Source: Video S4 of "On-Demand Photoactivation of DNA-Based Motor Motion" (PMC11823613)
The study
The authors build synthetic rolling motors, 5 µm silica beads coated with DNA "legs", on a gold-coated chip carrying RNA "fuel". The enzyme RNase H cuts RNA only when it is paired with DNA. The fuel is covered by photocleavable RNA blocking strands, which 375 nm UV light can cut, and the authors test whether light can control the motors. There are no cells.

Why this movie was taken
It belongs to the UV-patterning experiments. Beads sit on the blocked RNA chip with RNase H, and straight lines are drawn with UV. Left panel: brightfield (beads). Centre: Cy3 on the RNA fuel (red). Right: merge. Cy3 is quenched while the blocker is bound, so it brightens where fuel is uncovered; it dims where the fuel is cut, and also by photobleaching. 100× objective, one frame every 10 s, for 21 min 10 s; clock in min:s. A scale bar is drawn at lower right; its length is not stated for the video (5 µm in the related figure).

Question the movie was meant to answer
How do the beads move relative to the UV-drawn lines, and how does the Cy3 signal change over time?

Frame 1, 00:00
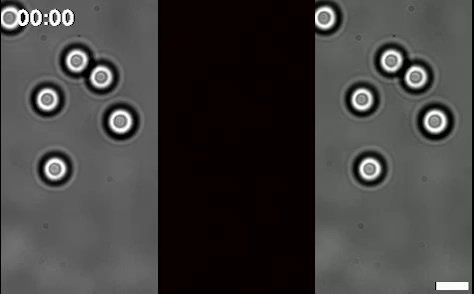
The motors here are 5 µm silica beads carrying DNA legs, sitting on a gold-coated chip covered with Cy3-labelled RNA fuel. In motors of this type, the legs pair with the fuel beneath the bead, RNase H cuts the RNA in those DNA–RNA duplexes, and the freed legs bind intact fuel alongside. Because a bead has already consumed the fuel behind it, rolling onto fresh RNA is favoured: a burnt-bridge mechanism, with RNA hydrolysis driving and biasing the motion.

On this chip, photocleavable RNA strands cover the fuel, so the legs should find little to bind and RNase H little to cut, since a blocker–fuel duplex is RNA–RNA. UV lines should uncover fuel locally, testing whether light can decide where motors bind and roll.

At 00:00 the system appears to be in its blocked state. The Cy3 panel is essentially dark, with no line or track, as expected if blockers still quench the fuel, although display scaling could hide a weak signal. Five beads lie fully in view, two of them touching or nearly so, and a sixth sits at the field's edge. A single frame cannot tell whether they are tethered, stalled or just resting on the surface; later displacement, or its absence, will.

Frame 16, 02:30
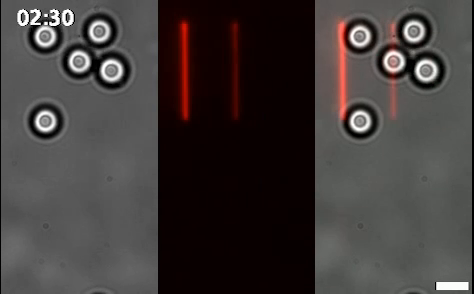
UV has now uncovered fuel locally: one Cy3 line appears faintly at 02:20 and is bright by 02:30, when a second is just emerging, while the surrounding chip stays dark. This fits photocleaved blockers releasing quenched fuel only where light fell. The second line is as faint at 02:30 as the first was at 02:20, so it is probably dimmer only because it was drawn about 10 s later, rather than because of a lower dose, fuel cutting or bleaching.

The beads were already mobile before any line appeared, so displacement alone is not evidence of motor activity. Four shifted by about one and a half to two bead diameters in uneven steps, making and breaking contacts, and one left the field. Their largely shared heading suggests Brownian motion plus drift over blocked RNA, rather than RNase H-powered rolling. One bead barely moved, so it is probably tethered by leaky unblocked fuel or nonspecific adhesion. It now sits on the second line. Two others lie beside the first line, with their contact points off it, so capture is not yet shown.

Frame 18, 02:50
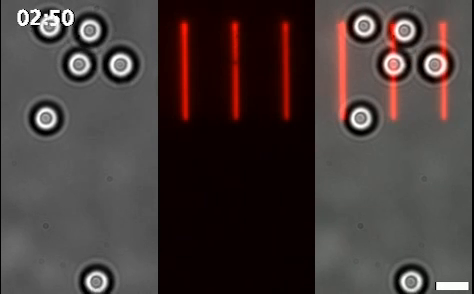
The UV is uncovering fuel line by line. The middle line, faint at 02:30, nearly matches the first by 02:40, while a third appears faint at 02:40 and brightens by 02:50. Each line thus gains most of its signal within about 10–20 s and stays narrow.

The nearly stationary bead still sits on the middle line, and a Cy3-poor gap opens at about its contact point. The line first uncovered almost evenly there at 02:30; the gap shows by 02:40 and stands out more by 02:50 as the line on either side brightens. Shielding of the UV by the bead therefore fits less well than RNase H cutting fuel as soon as the legs can bind it, although a local effect of the bead on the fluorescence is not excluded.

Other beads separate: one moves toward the middle line, another toward the third, each by roughly a third of a bead diameter. DNA legs cannot reach fuel micrometres away, so these approaches are probably Brownian. A further bead drifts into the field over blocked RNA. Motor-driven rolling remains unproven.

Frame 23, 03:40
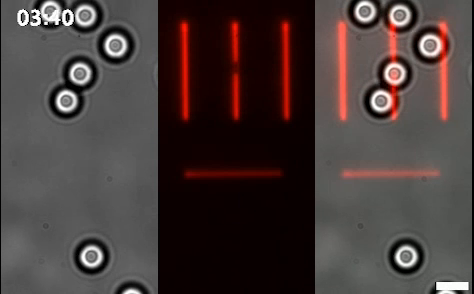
The bead on the middle line now behaves like a burnt-bridge motor. It advances steadily along the line by about a quarter of a bead diameter in 50 s, staying centred on it, while the Cy3-poor gap lengthens from a notch into a wake. The gap's leading edge keeps up with the bead's contact point and the part behind stays dark. A fixed UV shadow would not grow, and an optical effect should move with the bead, so RNase H cutting of leg-bound fuel is now the best explanation, although rotation itself is not visible.

The other beads mostly drift the opposite way over blocked RNA, so flow does not explain this motor's heading. One drifter comes up against it, but with its contact point off the line. The bead beside the third line leaves no gap there, so neither shows capture.

A fourth line, perpendicular to the others, appears faintly at 03:40 as UV begins uncovering fuel there; no bead is on it yet.

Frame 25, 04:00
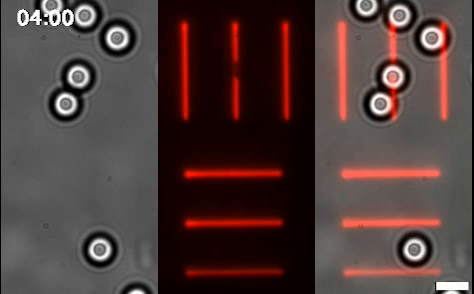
The captured motor keeps consuming its track. It advances about another tenth of a bead diameter along the middle line, close to its earlier pace, and the Cy3-poor wake lengthens by a similar amount from the same fixed rear end. That matched growth further supports RNase H cutting of leg-bound fuel, since bleaching would dim the whole line.

The touching bead also shifts in the motor's direction, against the drift of most free beads. The motor may be nudging it, but its contact point remains off the line, so one small step could be Brownian. Another bead near the middle line's far end has stayed put; without a visible Cy3 gap, capture cannot be distinguished from nonspecific adhesion.

UV continues uncovering fuel in sequence: the fourth line is bright by 03:50, a fifth follows by 04:00, and a sixth is just emerging. A drifting bead now lies between the last two, probably still over blocked RNA.

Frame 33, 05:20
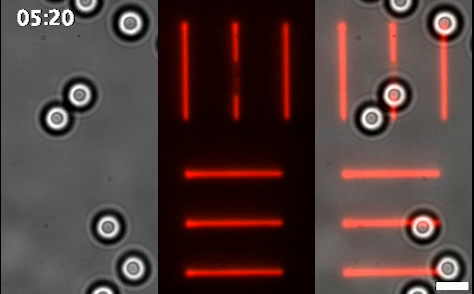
The captured motor keeps rolling and burning its track, advancing a little over half a bead diameter along the middle line, slightly faster than before. Its Cy3-poor wake lengthens to match, with the front still beneath the bead and the rear end fixed. Faint Cy3 remains in the wake, so RNase H probably leaves some fuel uncut or out of the legs' reach. Unworked lines stay bright, which argues against bleaching.

The touching bead travels with the motor, against the general drift, and is displaced sideways off the line. Sustained co-movement favours pushing or adhesion over the chance step considered earlier.

The drifter beside the third line reaches that line's end by about 04:50 and then stops. This could be new capture by DNA legs binding fuel, but no wake is visible yet. Another bead has just reached the fifth line, still moving. The bead near the middle line's far end has now drifted away, so neither capture nor firm adhesion held it.

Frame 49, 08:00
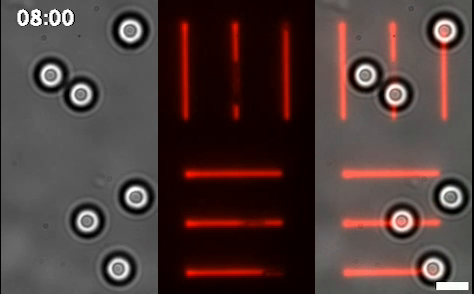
RNase H is now burning fuel beneath at least four captured beads, but their motion is not strictly one-way. The bead on the fifth line advances about two-thirds of a bead diameter along it, leaving a matching Cy3-poor wake. The bead at the third line's end moves inward by about a quarter diameter as Cy3 fades behind it, so capture there is now supported.

A bead entering from the field's edge settles on the sixth line by about 06:10, clears Cy3 as far as the line's near end, then turns back over the depleted track. The middle-line motor creeps forward until about 06:40, then retreats to roughly its 05:20 position. The leftover Cy3 beneath its retreat falls by about another quarter beyond the general dimming, so its legs are probably rebinding residual fuel that RNase H then cuts.

Its former neighbour separates and, near 07:10, passes over the first line without stopping or dimming it, so brief contact with uncovered fuel does not guarantee capture. Another bead passes just beyond the fifth line's end uncaptured. Unvisited lines have dimmed evenly by roughly a sixth since 03:40, probably by bleaching, which cannot explain the sharp moving fronts.

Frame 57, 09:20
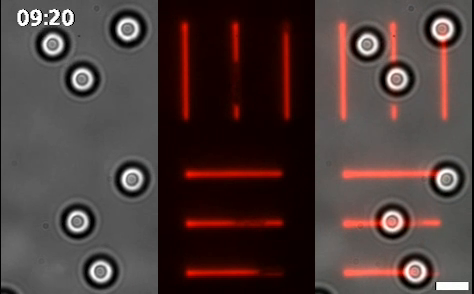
RNase H-driven motion resumes where legs reach intact fuel. The sixth-line bead crosses its depleted stretch and rejoins the uncut front, covering a little over half a bead diameter. The front then recedes slightly beneath it, so its turn at the line's end leads back to fresh RNA. The fifth-line bead advances nearly a third of a diameter, and its wake lengthens to match.

The middle-line bead instead travels back through its own wake by about half a diameter, toward the intact fuel behind its starting point. Neither wake boundary shifts, but the leftover Cy3 along its path falls by about 40% beyond the general dimming, with the darker stretch growing as it moves. Its first pass had therefore left fuel behind, and this second pass probably burns part of it. Two unbound beads move the same way, so drift may still set the heading. Its neighbour moves about twice as far and separates.

The third-line bead hardly moves despite that drift, so its legs probably still hold it. A wandering bead nears the fourth line's end, but the intact Cy3 there gives no sign of capture.

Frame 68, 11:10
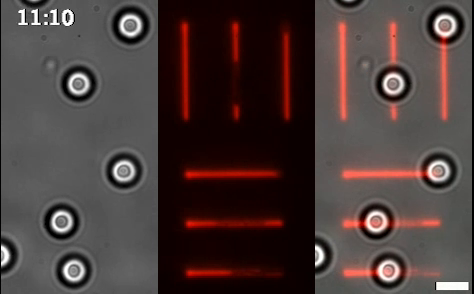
The fifth- and sixth-line motors give the clearest burnt-bridge motion so far, running without visible reversal. The fifth-line bead advances about half a diameter and the sixth-line bead about nine-tenths, each keeping pace with its receding Cy3 front. The free beads drift mainly across these lines, so flow alone does not explain runs that follow them. The slower fifth-line bead leaves the brighter wake, with over half the Cy3 remaining against roughly 40% behind the sixth-line bead. Sparser or off-centre leg contact could explain both its lower speed and its incomplete cutting.

The bead near the fourth line's end, not evidently captured before, moves onto it by 09:40 and stays. The bright tip then recedes by about 0.7 µm beneath it, so capture with fuel cutting is now likely.

The middle-line bead shifts only slightly within its wake, whose boundaries stay fixed; with little fuel in reach, it is probably stalled. In other DNA motors of this kind, pauses were attributed to trapping in already visited, product-rich regions (PMC10891099). The third-line bead also makes no inward progress. Its former neighbour drifts out of the field, passing beside the first line and leaving that line's Cy3 intact.

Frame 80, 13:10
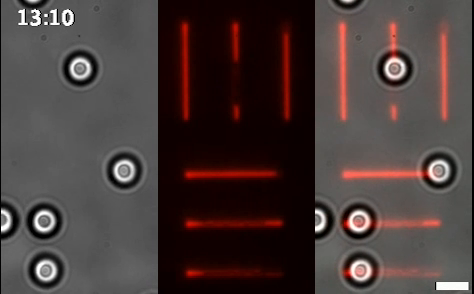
The fifth- and sixth-line motors keep up steady burnt-bridge runs at the same unequal speeds. Taking the beads as 5 µm, the sixth-line motor covers nearly 5 µm in two minutes (about 2.4 µm/min) and the fifth-line motor a little under 3 µm. Each Cy3 front recedes to match, leaving only short stretches of intact fuel ahead.

The third-line bead lets go: between about 11:30 and 12:00 it slides outward off the line's depleted tip to the field's edge, and then leaves. The rest of that line keeps its fuel, so it had probably cut the tip fuel and lost its last tethers. The hold inferred earlier was therefore temporary.

Moments later the middle-line bead shifts the same way, covering about 0.6 diameter between 12:00 and 12:20 and sidestepping by roughly 1 µm, before settling near the edge of intact fuel and slipping back slightly. That is several times faster than any burning run here and the edge does not recede, so a drift or thermal excursion on loose tethers is likelier than renewed cutting.

The fourth-line bead stays put while the tip recedes only slightly further, which suggests fuel cutting without productive rolling. A free bead drifts up close to the fifth-line motor without visibly interrupting it.

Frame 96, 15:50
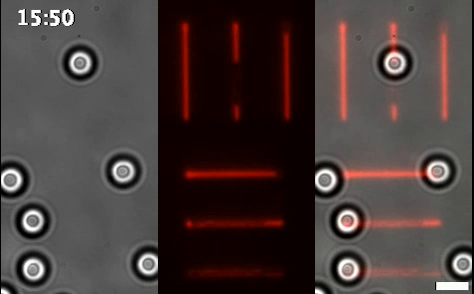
The sixth-line motor uses up its track. It covers about half a bead diameter to reach the line's end near 14:30, as the last bright Cy3 there disappears, leaving only patchy residual signal along the line. It then moves back about a quarter diameter over the depleted track by about 15:10 and largely returns. With no fresh RNA ahead, its bias is probably lost, but remaining tethers seem to hold it on the line.

The fifth-line motor advances only about 0.4 of a diameter, well below its earlier pace, as its front shrinks to a small spot at the tip. A free bead comes within about a tenth of a diameter of it from 14:00 to 14:30, without clear contact, then moves away by 14:40. Because the motor stays slow afterwards, the shrinking fuel ahead or sparse leg engagement explains the slowing better than obstruction. The free bead drifts up beside the fourth line's end without evident capture.

The middle-line bead slips forward, then returns to the edge of intact fuel. The edge does not clearly recede, so renewed cutting remains unproven. The fourth-line bead stays put, and its Cy3 tip barely changes.

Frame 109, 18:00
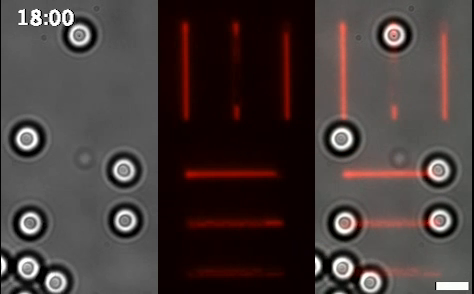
The middle-line bead has become an active burnt-bridge motor again, now running opposite to its original heading. After waiting at the edge of intact fuel, it advances steadily by nearly a bead diameter (about 4.7 µm, or 2 µm/min), while its Cy3 front recedes to match and leaves only a short stretch ahead. That is close to its first run's pace. RNase H cutting of leg-bound fuel, not drift alone, is therefore the best explanation for this run. Its earlier stall was reversible: remaining tethers probably kept it on the line until its legs rebound fresh RNA.

The fifth-line motor uses up most of the bright spot at its tip by about 17:00 and then only jitters there. A free bead arrives over that line's far, intact end by 17:40 and shifts inward by 18:00, when the Cy3 at that end first dims slightly. This could be the start of capture, but one frame cannot establish it.

Drifting beads crowd the sixth-line bead, which stays near its exhausted end. The fourth-line bead still does not roll. Another bead nears the first line's end without evident capture.

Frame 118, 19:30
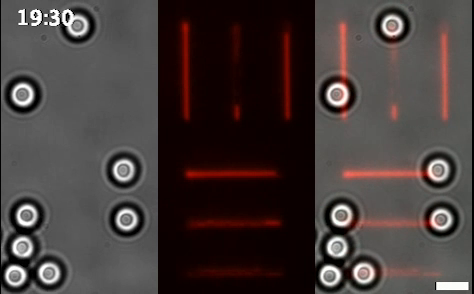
The middle-line motor burns the last bright fuel at this end of its track. It advances another 0.4 bead diameter by about 19:00 as the Cy3 tip fades, then slips back slightly. Shared drift favours this heading, but the local Cy3 loss still supports RNase H cutting. The fuel stub at the line's opposite end remains intact.

Exhausted tracks hold beads weakly. The bead at the sixth line's spent end leaves by about two-thirds of a diameter and touches the fifth-line bead, which then shifts about a quarter diameter off its own line. Few remaining tethers, drift and pushing probably all contribute. Another bead moves onto the depleted sixth line.

At the fifth line's intact end, the recent arrival resists the drift, and the bright tip recedes by about half a micrometre by 18:50 and then holds. This supports capture with brief fuel cutting but no productive rolling. The bead near the first line lingers at its tip, then moves rapidly alongside without a wake, so it is probably drifting. The fourth-line bead stays put.

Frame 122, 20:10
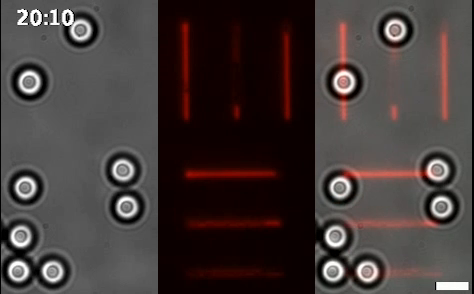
The first line has now probably captured a bead. The bead that was drifting alongside it slides onto the line by 19:50 and follows it for about a fifth of a bead diameter. A small Cy3-poor notch appears by 20:00 and persists just behind the bead's contact point. Other beads drift the same way, so the heading proves little, but local fuel loss points to RNase H cutting beneath engaged legs.

The spent fifth-line motor instead leaves its track, moving nearly a bead diameter toward the fourth line, consistent with losing its last tethers. The bead at the fifth line's intact end also slips off sideways by about 0.4 diameter, coming near the fourth-line bead without yet touching it. The shortened Cy3 tip it leaves erodes no further, so its capture was probably real but short-lived. The fourth-line bead holds its position against the drift, supporting real tethering.

The middle-line bead only wanders over exhausted fuel, first moving back against the drift, then partly returning.

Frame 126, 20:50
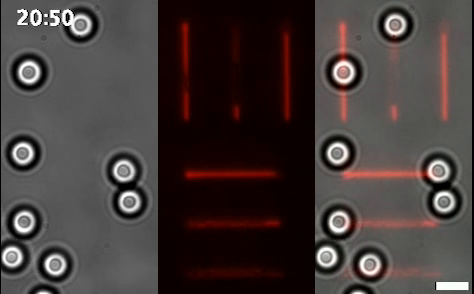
The first-line bead now behaves like a burnt-bridge motor, confirming the capture suspected earlier. It advances steadily along the line by about 0.3 bead diameter (roughly 1.6 µm in 40 s), close to the sixth-line motor's pace, while its Cy3 notch lengthens into a wake with a fixed rear end. Shared drift favours this heading, but the dark front keeping up with the bead points to RNase H cutting fuel bound by its legs.

The former fifth-line motor instead drifts a little over one diameter, fastest in the first 10 s. It passes just beyond the fourth line's opposite end and leaves the Cy3 there intact, so its legs probably missed the fuel. The bead on the depleted sixth line also slips slightly off, consistent with weak tethering.

The fourth-line bead still barely moves as its neighbour closes in, reaching it only by about 20:40. The middle-line bead edges to its spent tip.

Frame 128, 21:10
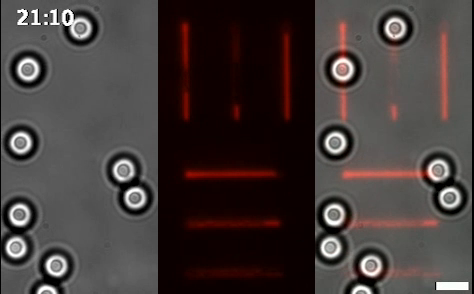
Only the first-line bead still shows clear burnt-bridge rolling as the recording ends. It advances about another tenth of a bead diameter along its line (roughly half a micrometre in 20 s, near its earlier pace or slightly slower), and its Cy3-poor wake lengthens to match from the same fixed rear end.

Where fuel is spent or still blocked, beads mostly follow the drift. The former fifth-line motor moves on past the fourth line by about a third of a diameter, and the former sixth-line bead, now near the fifth line's spent end, leaves it by a similar distance, with another bead coming up close behind. The middle-line bead slips back against the drift over depleted RNA, which suggests thermal wandering on weak tethers.

The fourth-line bead stays put while its neighbour pivots around it, supporting real anchoring without productive rolling. Unvisited stretches have by now lost about half their Cy3 signal, but evenly and without fronts, as bleaching would do. Sharp, bead-matched wakes still need local RNase H cutting. UV therefore sets where fuel is available, but does not guarantee capture, direction or lasting attachment.

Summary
DNA-legged beads can bind RNA fuel only where UV has cut the blockers. RNase H then cuts the leg-bound fuel, favouring rolling onto intact RNA. Before UV, beads drifted over a dark chip (00:00–02:10). Six Cy3 lines appeared one after another from 02:20 to about 04:00. A gap opened under the middle-line bead by 02:40, and it was rolling by 03:40 with a Cy3-poor wake. Beads entering the fifth and sixth lines near one end followed them at roughly 1.4 and 2.4 µm/min (11:10–13:10, taking beads as 5 µm) and burned to the other ends by about 17:00 and 14:30. The middle-line bead retreated through its wake, cutting leftover fuel (06:40–09:20), stalled, then rolled the opposite way (15:50–18:00) and burned that tip by about 19:00. A first-line bead was captured near 19:50 and was still rolling at 21:10. Beads on spent fuel wandered, slipped back or left. The third-line bead detached near 11:40, while the fourth-line bead stayed anchored almost without rolling.

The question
Captured beads move along UV-drawn lines, and Cy3 disappears beneath and behind them; uncaptured beads cross the blocked chip with the drift, and one crossed the first line without capture near 07:10. Cy3 rises within about 10–20 s of exposure, then falls locally as wakes lengthen (03:40–05:20, 09:20–13:10, 15:50–18:00, 20:10–21:10). Unvisited stretches also lose about half their displayed signal between 04:00 and 21:10, evenly, probably by bleaching, perhaps with other slow loss. Matched bead and front movement makes bleaching a poor explanation for the wakes. The burning runs (about 24–40 nm/s) are close to the 30–50 nm/s reported for other highly polyvalent DNA motors (PMC10891099). The movie answers the descriptive question clearly, but the mechanism only partly: rotation is invisible, drift contributes, few beads were captured, and there is no RNase H-free control.

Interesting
1. The middle-line bead reversed after stalling. It reached the intact fuel by a fast shift (12:00–12:20) just after the third-line bead was swept off the same way, so drift or thermal motion on loose tethers probably returned it to fresh fuel. The reversal is clear; its cause is uncertain. Flow-free chambers and varied leg density would test this.

2. One pass leaves fuel behind: after allowing for general dimming, over half the Cy3 stays in the fifth-line wake, about 40% in the sixth and about 30% in the middle one. The middle bead's second pass then removed close to half of what was left, so part of the residue is still cuttable. I am fairly sure of this, less of why one pass is incomplete. Wakes keep more Cy3 along one flank, so contact may be off-centre or narrower than the line, and legs may be sparse. Narrower lines, and adding fresh RNase H with free complementary DNA, would test this.

3. The fourth-line bead held against drift and a neighbour for over 11 minutes. It cleared only about 1 µm of the tip, nearly all by 13:10, and then stayed put. Non-cleavable or nonspecific contacts may anchor it. The anchoring is well supported; the cause is a guess. Marked beads could reveal rotation, and legless beads or competitor DNA could distinguish adhesion from hybridization.

